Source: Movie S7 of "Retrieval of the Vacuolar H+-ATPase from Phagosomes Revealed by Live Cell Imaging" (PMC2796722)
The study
The authors feed living yeast to Dictyostelium discoideum amoebae and follow the proton pump V-ATPase, which acidifies phagosomes, through the phagocytic pathway by confocal microscopy.

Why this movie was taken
It compares the V-ATPase on a phagosome with the pH around its yeast, late in the pathway. Cells (strain AX2-214) express VatM-GFP, a transmembrane V-ATPase subunit (green), and DdmCherry-LimEΔ, a filamentous-actin probe (red). About 4 h earlier they were mixed with living budding yeast coated with FITC, also green, which is dim in acid and brighter at neutral pH. VatM-GFP and FITC cannot be told apart by colour. V-ATPase is also abundant on endosomes and on the contractile vacuole. Cells lie in pH 6.0 buffer under a thin agarose layer. Single view, green and red merged, spinning-disk type system (Ultra View). Images in the study were taken every 0.5 or 1 s; the exact interval here is not given. The matching figure covers 281 s. No clock or scale bar is visible in the two frames checked.

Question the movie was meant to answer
How do the green signals of the phagosome membrane and of the yeast inside it change over time, and what happens to the phagosome?

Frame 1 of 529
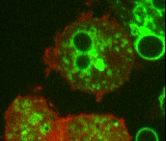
The central amoeba is digesting or carrying yeast it swallowed earlier. In Dictyostelium, actin drives the phagocytic cup and then leaves the closed phagosome. V-ATPase arrives within minutes and pumps protons into the lumen, activating digestive enzymes. In other work the pump is kept for about 45 min, then retrieved, the lumen returns toward neutral, and indigestible remains are expelled by exocytosis (PMC5900056); when this yeast was swallowed is not known. VatM-GFP reports where the pump is and FITC on the yeast reports the pH it meets, so the movie can ask whether pump loss and neutralisation go together.

At this moment two round, dark-centred bodies, most likely yeast in phagosomes, lie side by side, each enclosed by a broad, uneven signal and crowded by smaller vesicles. That fits membranes still carrying V-ATPase around yeast whose FITC is quenched by acid, but the rim could include both labels, so acidity is an inference. The compact, very bright body beside them could be a pump-rich endosome or vacuole, or FITC-bearing material. LimEΔ marks F-actin in the cortex and ruffling protrusions, with no distinct coat on either phagosome, as expected long after uptake. The thin, even ring apart from the amoebae is probably an uningested yeast, its FITC wall visible at the buffer's pH 6.

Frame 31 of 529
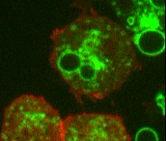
The amoeba is moving its two yeast phagosomes through the cytoplasm as a pair. The larger one travels steadily toward the cortex and ends just beneath it, while the smaller stays attached and the pair tilts. Phagosome transport in Dictyostelium is known to use microtubule motors, so motor pulling is plausible here, though cytoplasmic flow could contribute. No LimEΔ-rich coat forms on either phagosome, and there is no sign of expulsion.

The larger phagosome's rim becomes thinner and crisper, especially facing the cortex, as the crowd of vesicles falls behind between it and the probable nucleus. This could be the start of pump retrieval or yeast FITC becoming more visible, but its profile also widens, so a section nearer its equator may explain much of it. Neutralisation is not yet shown.

The very bright body repeatedly changes shape and finally spreads out beside the smaller phagosome, which favours a deformable, pump-rich membrane compartment over a solid FITC-coated fragment.

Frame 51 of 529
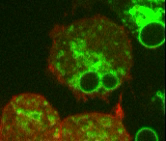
The amoeba is still carrying its two yeast phagosomes as a unit. After a pause, the pair leaves its cortical position and swings around inside the cell, and both phagosomes end side by side under a different stretch of cortex. They stay in contact throughout while the cell hardly moves, so this is internal transport. The vesicle network and the very bright compartment shift with them, which suggests shared microtubule pulling or bulk cytoplasmic flow rather than one phagosome being moved alone. Reaching the cortex earlier did not lead to docking or expulsion.

VatM-GFP-bearing vesicles crowd the flanks of the larger phagosome again and both rims stay bright, weakening the suggestion that pump retrieval had begun. Rim signal still cannot separate pump from FITC, so pH remains unresolved. LimEΔ shows no actin coat on either phagosome.

A neighbouring amoeba builds an actin-rich protrusion at its edge, briefly ring-like and then tapering to a spike, probably ordinary ruffling or a small macropinocytic cup.

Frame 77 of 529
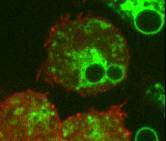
The amoeba keeps its two yeast phagosomes paired but reorients them slowly. The smaller one moves up along the side cortex, then late in the interval the larger swings back inward, so that only the smaller still touches the cell edge. Cortical contact again leads to neither an actin coat nor expulsion.

The larger phagosome remains embedded in VatM-GFP-bearing membranes, and the very bright compartment regathers against it. That is contact or clustering; fusion or delivery of pump is not shown. The smaller phagosome loses vesicles from its outer flank and its rim looks cleaner, which a changed focal section could explain, so neither pump retrieval nor neutralisation can be claimed.

Under the opposite cortex, a small VatM-GFP ring appears and then gives way to a broader, flattened outline. This is probably contractile vacuole membrane, which carries abundant V-ATPase, although no filling and discharge cycle is resolved. The neighbour's actin protrusion reopens as a ring before spreading into a spiky ruffle, with no cargo visibly taken in.

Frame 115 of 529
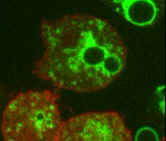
The amoeba still holds both yeast phagosomes in a pump-rich, probably digestive state, and now draws them back toward its centre. The smaller one rests against the side cortex for much of the interval, then the pair moves inward and vesicles again fill the gap to the cell edge. Cortical contact has again ended without an actin coat or expulsion. Both rims stay broad and bright, so neither VatM-GFP loss nor a separate rise in yeast FITC can be seen.

The very bright compartment stays against the larger phagosome while it caps it, stretches into a finger and sends out a thin extension. Its persistence suggests tethering or a shared microtubule anchor, perhaps near the centrosome; fusion remains unshown.

On the side away from the yeast, the cell pushes out two LimEΔ-marked lobes with a concave edge between them, possibly an open macropinocytic cup. In a neighbour, VatM-GFP rings around dark lumens become clear, probably acidifying endosomes coming into focus.

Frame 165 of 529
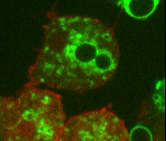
The amoeba swings its larger yeast phagosome out to the cortex and back while the smaller one, still attached, stays near the side edge like a pivot. The outward trip ends without a LimEΔ coat or expulsion, so these excursions look like back-and-forth transport, probably by microtubule motors, rather than commitment to exocytosis. The larger rim is thin where it faces the cortex, then is flanked by vesicles again after the return, so thinning there probably reflects local crowding and gives no evidence of pump retrieval. Yeast pH remains unresolved.

The very bright compartment loses its compact form: it spreads over the larger phagosome, fans into two arms around the probable nucleus, and ends as a looser cluster of vesicles and small rings. This suggests a dynamic cluster of VatM-GFP-rich endosomes rather than one vacuole, although some may have left focus.

The concave edge flattens without visibly enclosing a vacuole, weakening the macropinocytic cup idea. Its lower lobe instead meets a neighbour's LimEΔ-rich protrusion, while fine filopodia extend elsewhere.

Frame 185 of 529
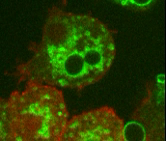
The amoeba turns its yeast phagosomes as a coupled pair. The larger first shifts toward the probable nucleus, then sweeps down past it while the smaller rises, so the tilt reverses without contact being lost. VatM-GFP-bearing vesicles travel with them and gather into a dense, fine meshwork between the larger phagosome and the nucleus. Microtubule motors probably pull the whole cluster, although cytoplasmic flow could contribute. The meshwork supports the idea of many small endosomes rather than one vacuole.

Toward the neighbour, the cell empties a lobe of vesicles and edges it with LimEΔ-rich spikes and ruffles. This looks like a pseudopod whose actin network keeps organelles out. No LimEΔ coat forms on either phagosome. The rims stay bright, and the larger one's thin outer side again lies where vesicles are sparse, so neither pump loss nor neutralisation is shown.

Another amoeba spreads a LimEΔ-edged lobe toward the thin-ringed yeast, but no phagocytic cup is visible.

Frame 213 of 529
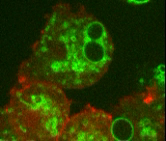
The amoeba carries its paired yeast phagosomes away from much of their vesicle crowd. The larger first slides down to the cortex, then both move rapidly up the side of the cell without separating. The dense VatM-GFP cluster stays lower down while the probable nucleus shifts toward it, so the pair is not permanently tied to that cluster, and my earlier idea of a shared anchor now looks weaker. Motor pulling remains likely, with cell-wide cytoplasmic flow contributing.

Freed from this crowd, both phagosomes show thinner, crisper rims, now even on the larger one's nuclear side. Fewer docked or neighbouring vesicles, a focal change or early pump retrieval could each explain this, and the rims, still possibly mixed pump and FITC, do not show neutralisation. No LimEΔ coat or expulsion follows.

The former vesicle-free lobe shortens, with LimEΔ-rich patches at its contact with the neighbour. Another amoeba concentrates LimEΔ at its edge and spreads against the thin-ringed yeast, which shifts sideways, probably pushed; no actin cup surrounds it.

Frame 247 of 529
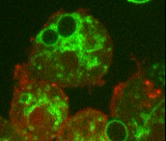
The amoeba carries its coupled yeast phagosomes around the inside of its cortex, from one flank, across the far end and onto the opposite flank, with the smaller one leading. The probable nucleus moves much less, so whole-cell rotation is unlikely to explain the sweep; microtubule motors probably pull the pair, perhaps helped by flow. Long contact with the cortex again brings no LimEΔ coat or expulsion.

VatM-GFP membranes regroup as the pair travels, filling the space between phagosomes and nucleus and trailing alongside the nucleus in a column. Both rims again look broad and bright, so the thin rims of the last note were probably a passing loss of neighbouring vesicles or a focal effect rather than pump retrieval. Yeast pH remains unresolved.

Beside the larger phagosome, membranes come to outline a dim area, possibly a contractile vacuole or large endosome. A neighbour extends a LimEΔ-rich protrusion that thins to a filament, without enclosing cargo.

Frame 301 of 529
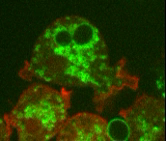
The smaller phagosome may now be gathering actin for the first time. Late in the interval a small LimEΔ patch, with fainter ones nearby, appears at its nuclear and outer sides, then fades to little more than a trace. In other work on Dictyostelium, WASH-driven actin patches on late endosomes help sort V-ATPase away before neutralisation, so this could be an early sign of pump retrieval. The patch could also belong to an adjacent endosome. The smaller rim looks somewhat weaker afterwards, but VatM-GFP vesicles still crowd the pair, so neither pump loss nor a pH rise is established.

Before this, the pair dips inward, returns to the side cortex, then climbs with the larger phagosome leading and settles under the far end, still without expulsion. The previously outlined dim area breaks up among vesicles.

At its base the amoeba extends a LimEΔ-edged, ruffling lobe, and VatM-GFP vesicles reach into its root from the dense column beside the probable nucleus. This is probably a new pseudopod.

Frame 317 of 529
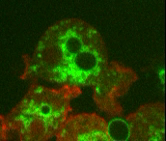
The amoeba draws its paired yeast phagosomes away from the far cortex and back toward the cell centre. The larger one leads down past the probable nucleus while the smaller follows, still attached, and VatM-GFP vesicles compact below them against the base, leaving the far end sparsely populated. The nucleus shifts less, so motor pulling still seems likelier than rotation of the whole cell. Another cortical stay has ended without expulsion.

No LimEΔ patch reappears on the smaller phagosome, and its rim is bright and densely flanked again. The brief actin signal therefore no longer supports the start of pump retrieval; it may have been transient or on a neighbouring endosome. Yeast pH remains unresolved.

The basal pseudopod fills out from spiky ruffles into broader lobes that stay poor in vesicles. In the neighbour below, a VatM-GFP ring around a dark lumen becomes clear and round, perhaps an endosome entering focus or a filling contractile vacuole, while its LimEΔ-rich ruffle spreads toward the central cell.

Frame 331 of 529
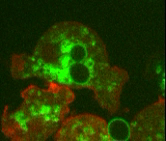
The amoeba gathers its VatM-GFP vesicles on the nuclear side of the two coupled yeast phagosomes, while the larger phagosome sinks to the basal cortex and the pair turns upright. As the crowd shifts, both rims become thin and continuous on their outer sides, but the nuclear sides stay thickly flanked. Such one-sided thinning fits vesicles moving away better than pump retrieval, and a mixed pump and FITC rim still says nothing firm about pH. A small ringed endosome settles beside the pair. Neither phagosome gains a LimEΔ coat, and neither is expelled.

The basal pseudopod loses its LimEΔ-rich ruffles and small vesicles enter it, probably as its actin network loosens. A second lobe widens on the opposite flank, and vesicles stream into its root.

In the neighbour, the VatM-GFP ring shrinks over a few frames and disappears, which fits contractile vacuole discharge or an endosome leaving focus. That cell then builds a compact LimEΔ-rich focus where it meets the central amoeba, probably a local actin push or adhesion at the contact.

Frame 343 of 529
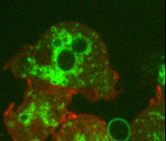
The amoeba lifts its larger yeast phagosome off the basal cortex and draws it in beside the probable nucleus, while the smaller one swings up and outward, so the pair tilts without separating. Most of the move comes in one quick run in the middle and then stops. Microtubule motors could produce such a run, but speed alone does not show it, and the neighbour pressing from below may also displace the contents. Another cortical contact ends without a LimEΔ coat or expulsion.

As the larger phagosome enters the VatM-GFP crowd, its thin outer rim becomes broad again, supporting vesicle crowding over pump retrieval; yeast pH remains unresolved. The dense crowd splits: part stays at the base, while part near the smaller phagosome resolves into rings around dark lumens, one fairly large. These are probably endosomes entering focus or swelling; fusion is not shown.

The neighbour spreads against the central amoeba, and its compact LimEΔ focus gives way to a broader band along the contact, favouring a transient actin push. A VatM-GFP ring appears deeper in that neighbour and persists. The central cell's basal pseudopod shortens.

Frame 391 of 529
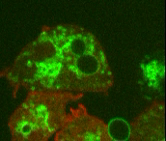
The larger yeast phagosome is probably beginning to lose V-ATPase, and actin patches appear beside it as it does. As this body swings from the nuclear side past the smaller one toward the outer flank, its rim signal above the lumen falls by about 40%, even along its least crowded stretches. Its profile keeps its size, which argues against a focal shift, and the uningested yeast barely dims, which argues against bleaching. Departing vesicles may explain part of the fall, and no FITC rise is evident.

During the fall a LimEΔ patch forms in the outer cleft between the two bodies. A second, brighter one then forms in the cleft facing the nucleus and fades to a dim, vesicle-poor area. Recurrence in the clefts of the pair makes an adjacent endosome less likely as the owner. WASH-generated actin is known to cluster V-ATPase for removal (PMC5450189), although LimEΔ does not identify the nucleator.

Under the cortex near the nucleus, a round VatM-GFP compartment sharpens, keeps roughly its size, then quickly collapses into patchy membrane. This resembles contractile vacuole discharge, although loss of focus is possible.

The central cell's basal pseudopod retracts to a smooth edge, while one neighbour raises LimEΔ-rich ruffles as a gap opens beside its contact with the next.

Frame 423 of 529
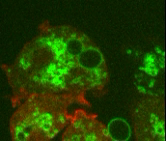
The amoeba carries its larger yeast phagosome up and outward to the side cortex, while the smaller one stays attached beside the VatM-GFP crowd. The larger phagosome's rim is now thin and nearly continuous, even where it touches the cortex, and most pump-rich vesicles lie toward the nucleus or beneath it. A small, faint LimEΔ spot keeps to its nuclear side over several views, then is barely detectable. That persistence makes a local actin patch on this phagosome more plausible, as WASH-driven V-ATPase sorting would require, though a neighbouring endosome could still own it.

The larger rim increasingly resembles the thin ring of the uningested yeast. It may therefore be losing VatM-GFP and gaining a larger FITC share, but its signal has not clearly risen, so neutralisation remains a guess. There is no full actin coat or expulsion.

Below, the neighbours spread LimEΔ-rich ruffles on either side of the gap between them. The VatM-GFP ring in one persists, which favours an endosome over a rapidly emptying contractile vacuole.

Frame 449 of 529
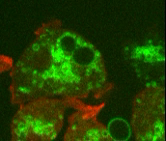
The larger yeast phagosome keeps the reduced rim it already had, while VatM-GFP-bearing membranes gather around it and its partner. The ring itself does not weaken further, but the surroundings brighten as vesicles fill the space between it and the cortex, so the rim stands out less from its background. No additional V-ATPase loss is therefore shown in this interval. No FITC rise appears either, and the luminal pH stays unresolved.

The coupled pair edges inward from the side cortex and upward, so another cortical stay ends without expulsion. The smaller body comes to lie just beneath the cortex, and its outer side becomes lined by bright, nearly continuous VatM-GFP membrane. This could be pump-rich vesicles flattening or docking there, or label on the phagosome membrane itself; fusion is not resolved. A small LimEΔ spot appears briefly beneath the larger phagosome, pressed against its edge, which is compatible with local WASH-type sorting but not proof of it.

Below, the two neighbours' LimEΔ-rich ruffles extend across their gap and meet in a compact, actin-dense contact.

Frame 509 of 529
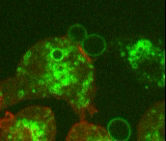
The amoeba expels its yeast by exocytosis. Some time is missing early in this interval. When the view resumes, VatM-GFP-bearing membrane is drawn taut beneath the cortex over both bodies, bridging the notch between them. It is probably the wall of one shared compartment, although flattened vesicles could look similar. With the lasting attachment, this suggests a mother yeast and its bud.

V-ATPase is thus still close around the pair shortly before release. The envelope then fades, thin cortical LimEΔ disappears over the smaller body, and this body slides out gradually. The larger stays partly embedded while its rim dims to a thin, continuous ring, then snaps out abruptly, within about 2 s if frames are 0.5 s apart. Its ring does not brighten on leaving. The yeast had therefore probably met near-buffer pH already, perhaps because the shared compartment opened as the smaller body emerged. Pump removal before opening, or spread of VatM-GFP into the plasma membrane afterwards, could each explain the fading. The remaining rings are probably FITC on the walls, dimmer than the uningested yeast's, perhaps from label loss during digestion.

Pump-rich vesicles stay in the cell. LimEΔ is sparse at first, then forms a band beneath the larger yeast, perhaps cortical repair, membrane recovery or a new grip. Deeper inside, a VatM-GFP ring sharpens around a dark lumen, probably an endosome. The actin contact with the neighbour thins to a strand.

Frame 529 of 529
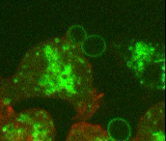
The amoeba has finished expelling its budded yeast and is resuming ordinary cortical activity. The LimEΔ band beneath the larger yeast fades within a few frames and no cup forms around either body. A brief cortical response to exocytosis, perhaps helping membrane recovery, now seems likelier than a new grip. Mother and bud still rest against the cell.

Their thin rings stay steady and dimmer than the uningested yeast's, although all probably now meet the same buffer. Slow pH recovery is therefore an unlikely cause; label loss or focal position fits better. The steady rings also support FITC on the wall rather than VatM-GFP, which stays inside the cell and gathers into a dense column beside the probable nucleus.

The sharp VatM-GFP ring I called an endosome vanishes within a few frames, so contractile vacuole discharge is equally possible, as is focus loss. Toward the neighbour, the thin actin strand broadens into a LimEΔ-rich, spiky lobe, probably a new pseudopod.

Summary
Dictyostelium uses V-ATPase to acidify a phagosome for digestion, later retrieves the pump, lets the lumen neutralise and expels what remains. At the start, the central amoeba holds two coupled yeast bodies, probably a mother and bud in one compartment, amid VatM-GFP membranes. Frames are probably about 0.5 s apart, but some time is missing between frames 451 and 452, so later clock times are uncertain. Through roughly frame 343 the cell moves the pair repeatedly to the cortex and back, probably with microtubule motors, without expulsion. The rims thin and thicken as vesicles leave and return. LimEΔ patches appear beside the smaller body at about 290–298 and in the clefts between the bodies at about 362–378. Over 343–391 the larger body's rim falls by about 40%, then holds level to 449. By 452 VatM-GFP-bearing membrane is stretched over both bodies beneath the cortex. It fades as the smaller body slides out (about 460–476), and the larger snaps out at about 482–485. A LimEΔ band beneath the larger yeast rises after about 500 and is gone by 529, while VatM-GFP membranes remain inside.

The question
The movie answers partly. Expulsion is clear. The phagosome's signal falls in two steps: around the larger body in 343–391, and around both as they emerge in 452–485. The first step occurs at constant profile size while the uningested yeast barely dims, so it probably includes V-ATPase retrieval, although departing vesicles contribute. The envelope at 452 shows that V-ATPase was still close around the pair shortly before release. A rise in yeast FITC is never seen. The larger ring does not brighten when it leaves the cell, so its surroundings were probably already near buffer pH, but whether by neutralisation inside the cell or by opening around the smaller body cannot be told. The two labels share one channel, so the delay between pump loss and pH rise cannot be measured. Rings left on the expelled yeast at 509–529 are probably FITC alone.

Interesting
1. The compartment reaches the cortex many times (for example by frames 31, 213 and 301) before it is expelled. Maturation, rather than arrival at the membrane, may limit exocytosis. I am fairly confident of the visits, less of the cause. Test: track many phagosomes with separate pump, pH and late-endosome markers, and with microtubules disrupted.

2. LimEΔ patches form in the clefts between the two bodies (about 362–378) just as the larger rim falls, with an earlier patch at about 290–298 and weaker ones at about 408–442. They could be WASH-driven sites of pump sorting, as known from other work (PMC5450189). In another cell of this study (Movie S5), actin patches surround a phagosome that has already lost VatM-GFP and is then expelled. My confidence is moderate that the patches belong to this compartment, low that they remove the pump. Test: co-image WASH and VatM in three dimensions, and repeat in WASH-null cells. The separate LimEΔ band after exit could aid membrane recovery.

3. The expelled yeast's rings have about two-thirds of the uningested yeast's contrast at the end. Digestion may have removed FITC or wall, though initial labelling or focus could differ, and the uningested ring itself loses about half its contrast over the movie, probably by bleaching. My confidence is moderate. Test: follow the same yeast before and after passage with a pH-insensitive second dye and z-stacks.

